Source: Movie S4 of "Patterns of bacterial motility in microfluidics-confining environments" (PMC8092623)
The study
The authors film individual swimming bacteria of five species, differing in size and flagellar arrangement, in PDMS microfluidic structures of different geometry and confinement, without external flow or concentration gradients.

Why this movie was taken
It covers the meandered ("combed" or "zigzagged") channels, whose walls carry comb-like teeth with 90° corners. Five panels, left to right: Vibrio natriegens, Magnetococcus marinus MC-1, Vibrio fischeri, Pseudomonas putida, Escherichia coli. Each design has three channels, with gaps of 5, 10 and 15 µm between tooth edges (left, middle, right in the paper's figure; whether the movie has the same orientation is unsure). Structures are 6 µm tall. Medium is LB, or PBS for M. marinus. Drawn lines are representative tracks: red, successful passage; yellow, unsuccessful. Image contrast differs between panels; the imaging mode of each is not stated here. Each panel has its own clock in seconds, and the clocks do not stay in step. No scale bar is visible.

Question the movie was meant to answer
How do bacteria of each species move through meandered channels of different gap width?

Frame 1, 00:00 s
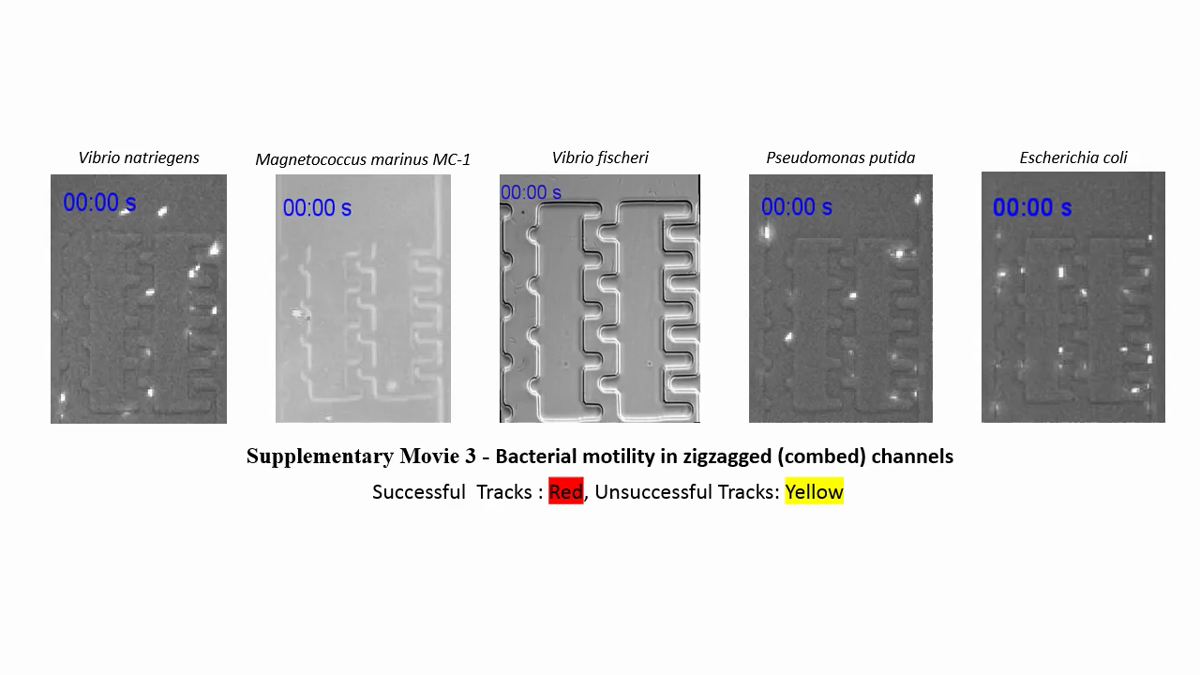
Five species of swimming bacteria are about to be tested against the same obstacle: channels whose toothed walls force a cell to turn repeatedly or be caught in a side pocket. From other work, each cell is driven by rotary flagellar motors powered by ion flow across its membrane, but the layouts differ. E. coli bundles flagella from all over its body and tumbles when motors reverse. P. putida (PMC5711944) and V. fischeri carry polar tufts, V. natriegens is usually described as polar, and the round M. marinus swims with two flagellar bundles (PMC7010408). With no imposed flow or gradient, passage should depend on propulsion, reorientation and wall contact. Swimmers tend to follow walls, so a 90° corner may either release a cell or hold it, and the 6 µm ceiling adds further surfaces.

At time zero, V. natriegens, P. putida and E. coli cells are already scattered through the devices, several of them among the teeth and others in the open areas outside the channels. M. marinus shows only a few candidate cells, one beside a tooth. In V. fischeri, a number of thin rods lie in the open lumen of the leftmost channel and a few among the middle teeth. No track lines are drawn yet, and one frame cannot separate swimming cells from stuck ones.

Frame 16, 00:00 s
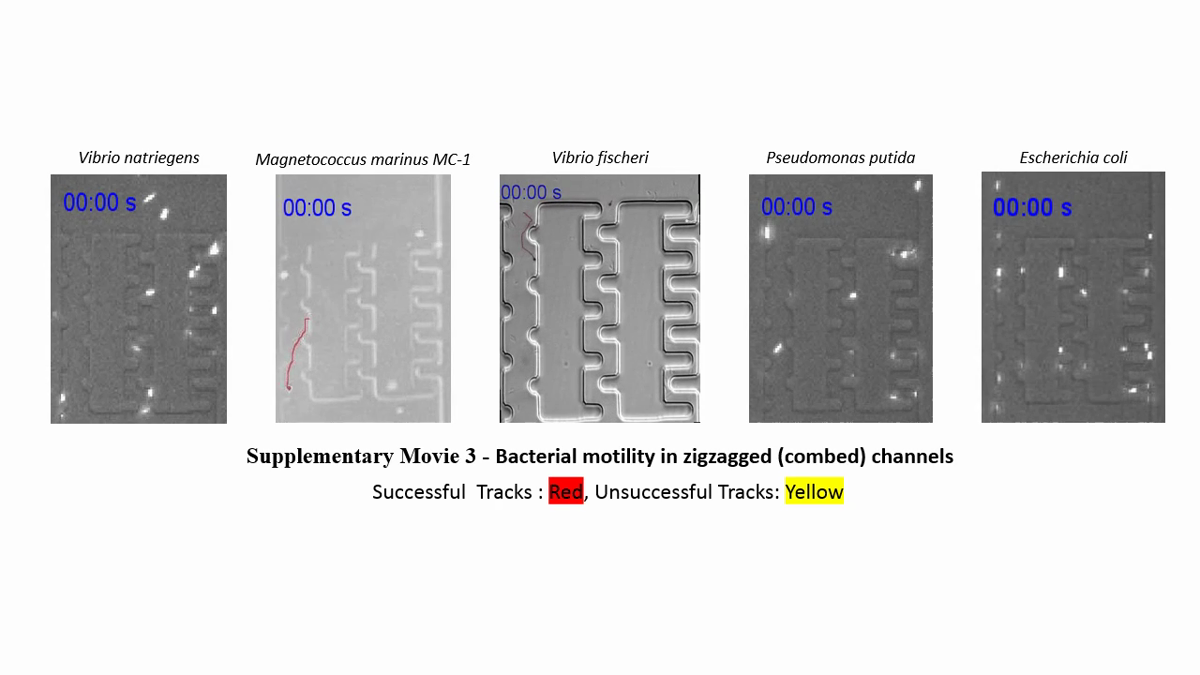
The interval favours a straight run past the teeth, with propulsion and wall release doing the work. One M. marinus cell leaves a tooth and swims down the leftmost channel, first along the tooth's edge, then obliquely across the open lumen without entering a side pocket; its red track marks it as successful. Its two flagellar bundles probably keep thrust steady, so the tooth deflects the cell rather than holding it. A second M. marinus cell works its way up the same channel, touching the tooth-lined wall on the way, arguing against flow carrying both.

A V. fischeri cell swims from the leftmost channel's entrance past the first teeth, staying near one wall.

In P. putida, one elongated cell leaves a tooth and swims obliquely across the leftmost channel, covering only about two of its own lengths. In V. natriegens, a cell from the open area approaches the lower end of the middle channel, where another cell is parked. Most other P. putida and E. coli cells barely move, so they may be wall-held, stuck or simply sampled over less time, since these three panels refresh only about four times per second of their clock and the clocks differ. That rules out a speed ranking.

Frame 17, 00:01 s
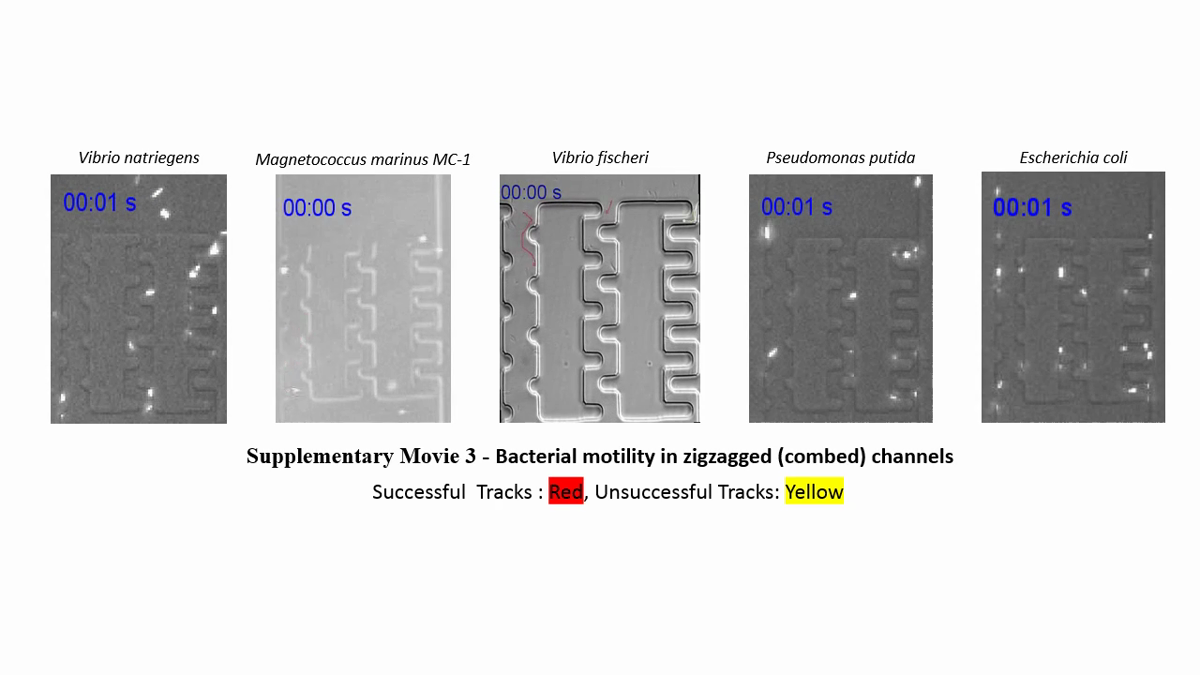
V. fischeri cells are now entering the toothed channels by separate routes, as expected if each cell steers by its own propulsion and wall contacts. The first cell gets only slightly farther along the tooth-lined wall of the leftmost channel. A second cell starts a short successful track at the middle entrance, and a faint yellow line at the rightmost entrance marks a run that will fail. How it fails is not yet visible. A corner may trap that cell, or it may turn back.

Most P. putida and E. coli cells keep their places beside teeth and in the open areas, although their clocks now read about one second. The elongated P. putida cell in the leftmost channel is the exception: it has swum on toward the opposite teeth and is now two to three body lengths from where it began. Because that swimmer was easy to see at the same sampling, its motionless neighbours are probably adhered or held against surfaces. V. natriegens shows mainly the newcomer closing in on the parked cell at the middle channel's lower end.

The successful M. marinus track has been cleared. A cell lies near its end, but its identity is uncertain.

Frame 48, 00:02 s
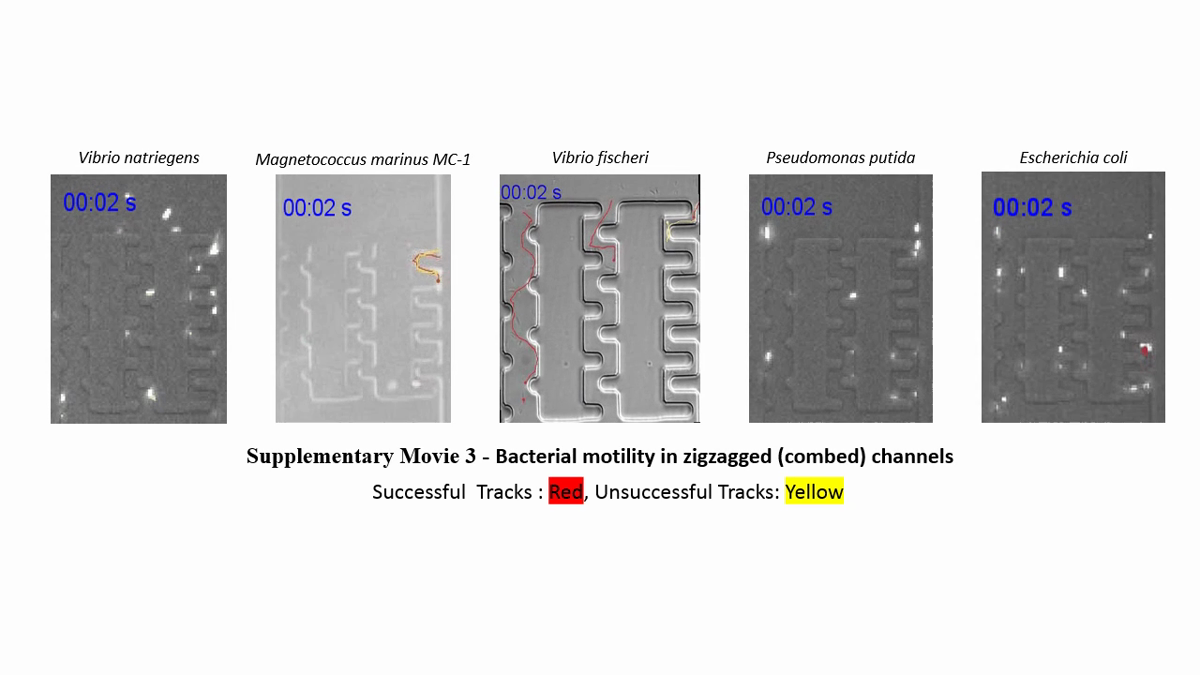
The channel shape now sets the swimming path: an open lumen lets cells weave, while closely meshed teeth force U-turns. The first V. fischeri cell runs nearly the whole leftmost channel, crossing between walls and glancing off teeth, so contact probably redirects its thrust without stopping it. A second V. fischeri cell rounds the first bend of the middle channel. In the rightmost channel, one successful run begins while the failing run moves back and forth near the first teeth.

M. marinus enters the rightmost channel, follows the first tooth and then pauses for over half a second in the outer recess before moving on, so a corner can hold even this swimmer briefly. A yellow track shows that a failing run shares this bend. An untracked M. marinus cell enters the same channel from its lower end, follows one tooth inward and stops there, so entry does not guarantee passage.

The P. putida swimmer reaches the opposite wall of the leftmost channel and stops dead, while two neighbours at the upper end of the rightmost channel shift outward. The V. natriegens newcomer swims in and halts beside the parked cell. An E. coli cell among the rightmost teeth starts a short, compact successful track, so not all E. coli there are stuck.

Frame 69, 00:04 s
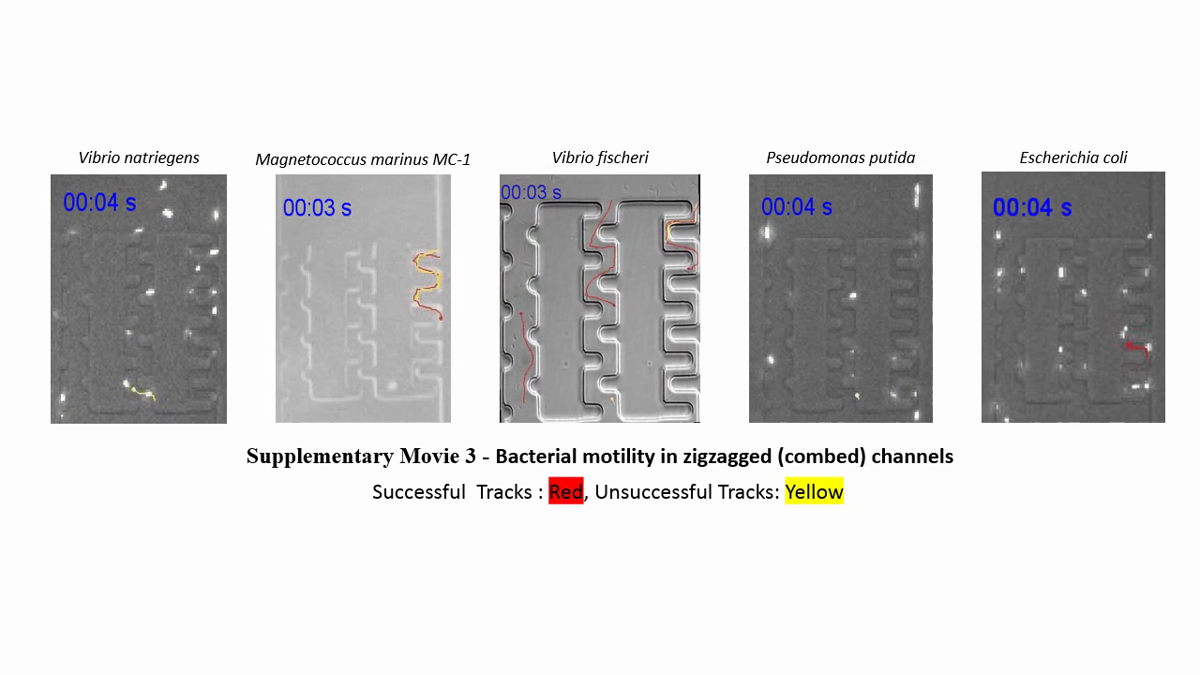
Individual cells are now working through the teeth bend by bend. In the rightmost channel, the successful M. marinus cell follows the wall through a second U-turn to the next outer recess, and the failing run trails it through the same bends, so that loss is not at the entrance. The untracked M. marinus cell that had entered from the lower end turns round at the first tooth and swims back out, so a single bend can also turn a cell back.

In V. fischeri, the second cell weaves past another middle-channel tooth, while a new cell swims up the leftmost channel, opposite to the first. Opposing traffic fits self-propulsion rather than flow. In the rightmost channel, the successful cell goes beyond the first bend, where the yellow track still lags.

The V. natriegens newcomer leaves the parked cell at the middle channel's lower end and crosses toward the opposite teeth, on a run marked as failing; the parked cell stays behind. E. coli advances slowly along one tooth toward another cell, perhaps through frequent reorientation or wall drag. The P. putida swimmer that had stopped at the leftmost wall sets off again after about two seconds, so wall holding there is reversible, and the pair near the rightmost entrance swims out. A failing P. putida track starts at the middle channel's lower end, but no cell can be made out beneath it.

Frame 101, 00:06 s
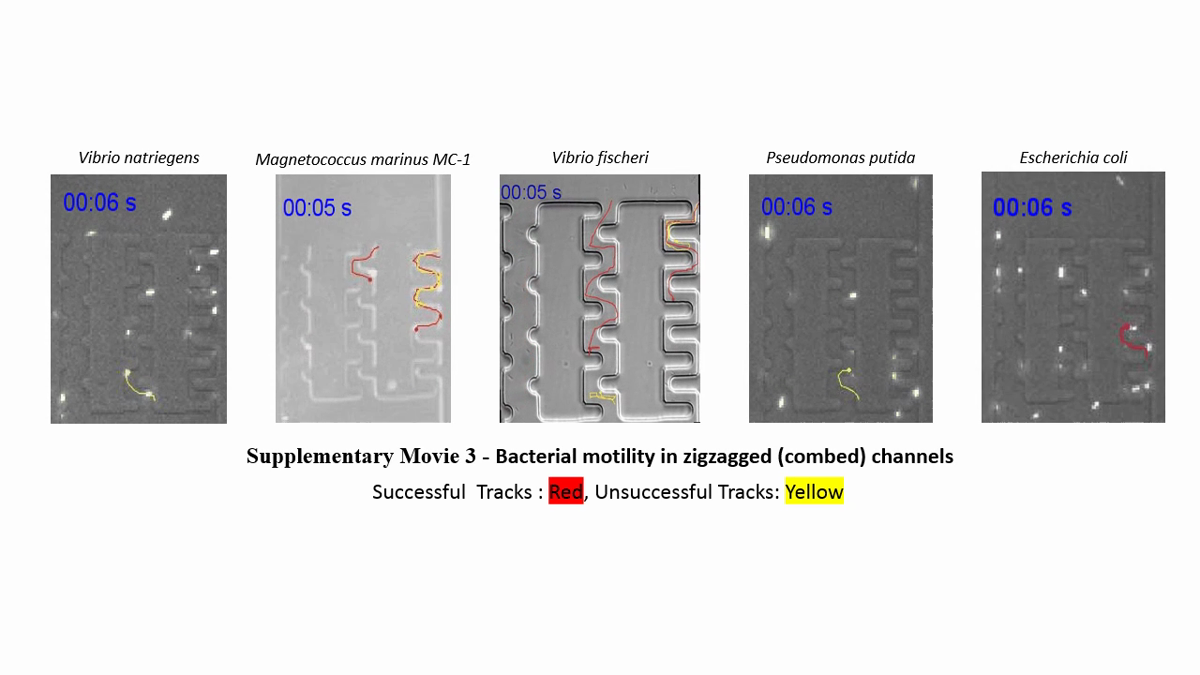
Turning back, not sticking, now ends one M. marinus run. In the rightmost channel, the failing cell reaches the third tooth, turns round there within a fraction of a second and is already back at the second bend, swimming toward its entrance. Reversal of its flagellar bundles or deflection by the corner could explain this. The successful cell ahead of it sits in an outer recess for over a second before moving round the next tooth, so corners can hold this species as well. A new M. marinus cell rounds the middle channel's first bend without delay.

V. fischeri also shows failure without sticking: one cell shuttles between walls near the middle channel's lower end, while the failing rightmost run loops back along the first tooth. Both have active propulsion but little net progress. The upward swimmer in the leftmost channel reaches the upper end, completing the opposite passage to the first cell. The middle cell goes deeper, then starts to double back at a recess.

V. natriegens crosses to the opposite teeth and then stops, so a corner is probably holding it. The P. putida swimmer moves slowly down the leftmost channel to its lower end. The failing P. putida track bends round a middle tooth, still without a distinct cell under it. E. coli rounds a tooth slowly, close to a neighbour.

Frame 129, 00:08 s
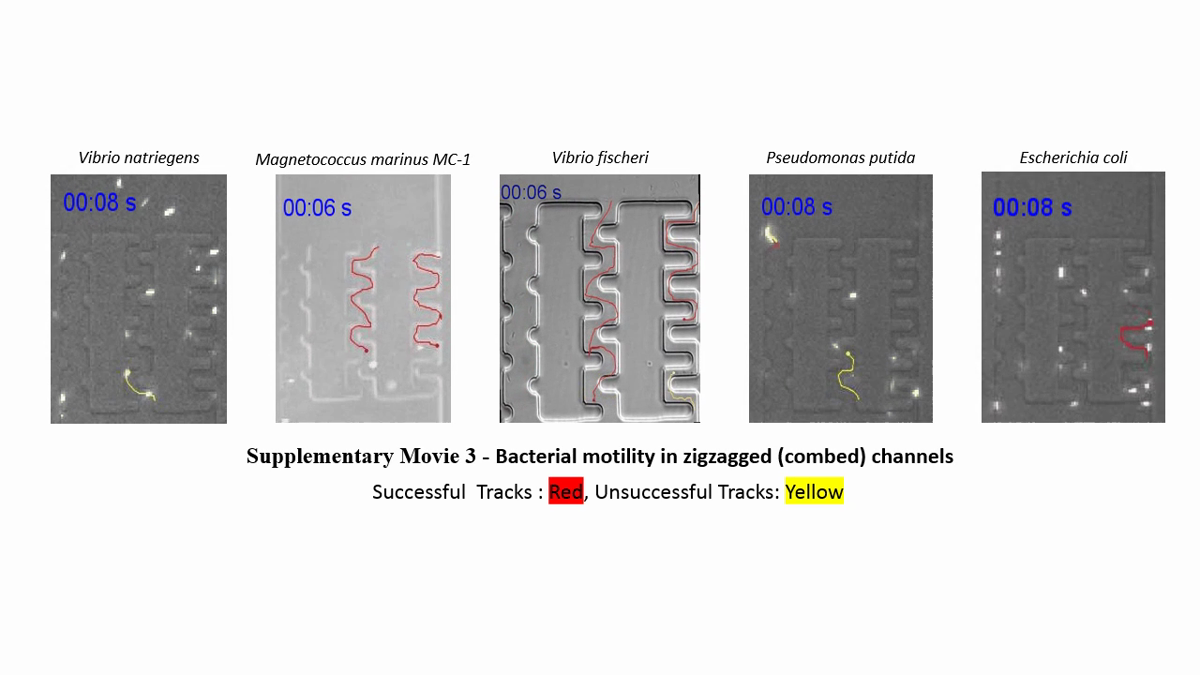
M. marinus now shows two outcomes in neighbouring channels. In the middle channel one cell weaves past several teeth in about a second of its clock, so those corners redirect it with little delay. In the rightmost channel, the failing cell swims back up through every bend it had passed and reaches the entrance, where its track is cleared: it was lost by reversing its course, with propulsion intact. The successful cell there rounds another U-turn and then pauses in the next outer recess.

In V. fischeri, the successful middle cell reaches the lower teeth and the rightmost one threads more bends. The failing middle cell stops shuttling and climbs past the lowest tooth before its track ends, and a new failing run starts at the rightmost channel's lower end.

A P. putida cell that had sat beside the middle teeth since the start leaves its place and crosses toward the opposite teeth, with the failing track following it, consistent with temporary wall holding rather than permanent adhesion. Another leaves the bright cluster at the leftmost entrance. The tracked E. coli cell crosses along its tooth to the outer recess, while the failing V. natriegens cell does not move and is probably still surface-held.

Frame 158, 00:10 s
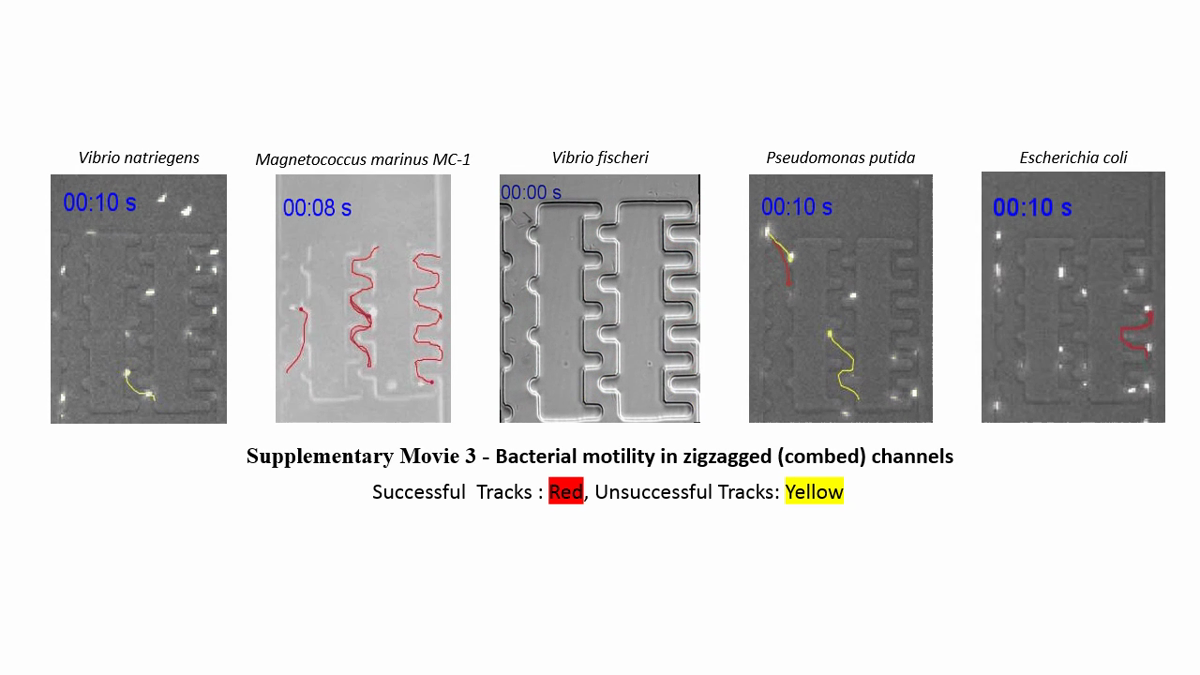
Wall contact is now separating passage from arrest in P. putida. The failing middle-channel cell reaches the opposite wall early in the interval, then stops there for about a second, so it is probably held in a recess. Near the leftmost entrance, two tracks set off along almost the same line. One bright cell stalls about level with the first tooth while a dimmer one slips past and continues slowly, so small differences in approach or surface contact may decide the outcome.

M. marinus keeps moving, and one cell changes its mind inside the bends. In the middle channel, the cell that had reached the lower teeth turns round, climbs back through about two bends, then turns again and heads down, all as one continuous path. Bundle reversal or deflection at a corner could do this. The rightmost cell leaves its recess and nears the lower end, and another swims up the leftmost channel from below. Travel both ways again argues against flow.

Before the V. fischeri clip restarts, its successful rightmost run reaches the lower teeth, while the failing run from below rounds one tooth and stalls along the next. Its reset clock and missing tracks are a replay, not loss of cells. E. coli climbs slowly along its outer recess, and the tracked V. natriegens cell stays put, consistent with prolonged surface holding.

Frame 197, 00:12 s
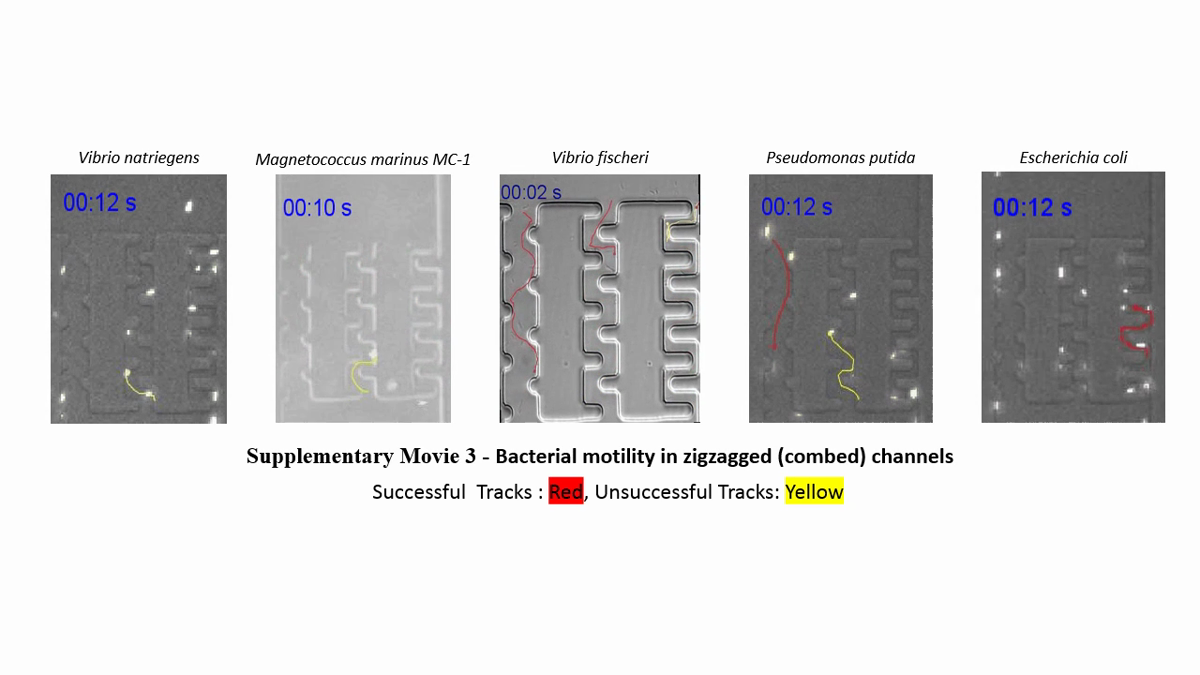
M. marinus now shows that smooth cornering does not commit a cell to one direction. In the leftmost channel, a cell rests briefly at the opposite wall, then leaves obliquely up the channel. In the middle channel, the shuttling cell runs back down through the bends it had already traced and reaches the lower end, where its track is cleared as a success. The same cell then turns back into the channel from that end and rounds the first bend quickly, now drawn as a failing run. One swimmer can thus be scored both ways, and its coming failure cannot be blamed on weak propulsion.

The successful P. putida cell creeps at first, then speeds up down the leftmost channel, as expected if wall drag has eased. Its stalled neighbour and the failing middle-channel cell stay put. The tracked E. coli cell leaves its outer recess and starts along the next tooth, so its holding was temporary. A second E. coli cell, parked since the start where that track began, leaves and takes the same path along the tooth. The tracked V. natriegens cell remains arrested. V. fischeri only replays its earlier runs.

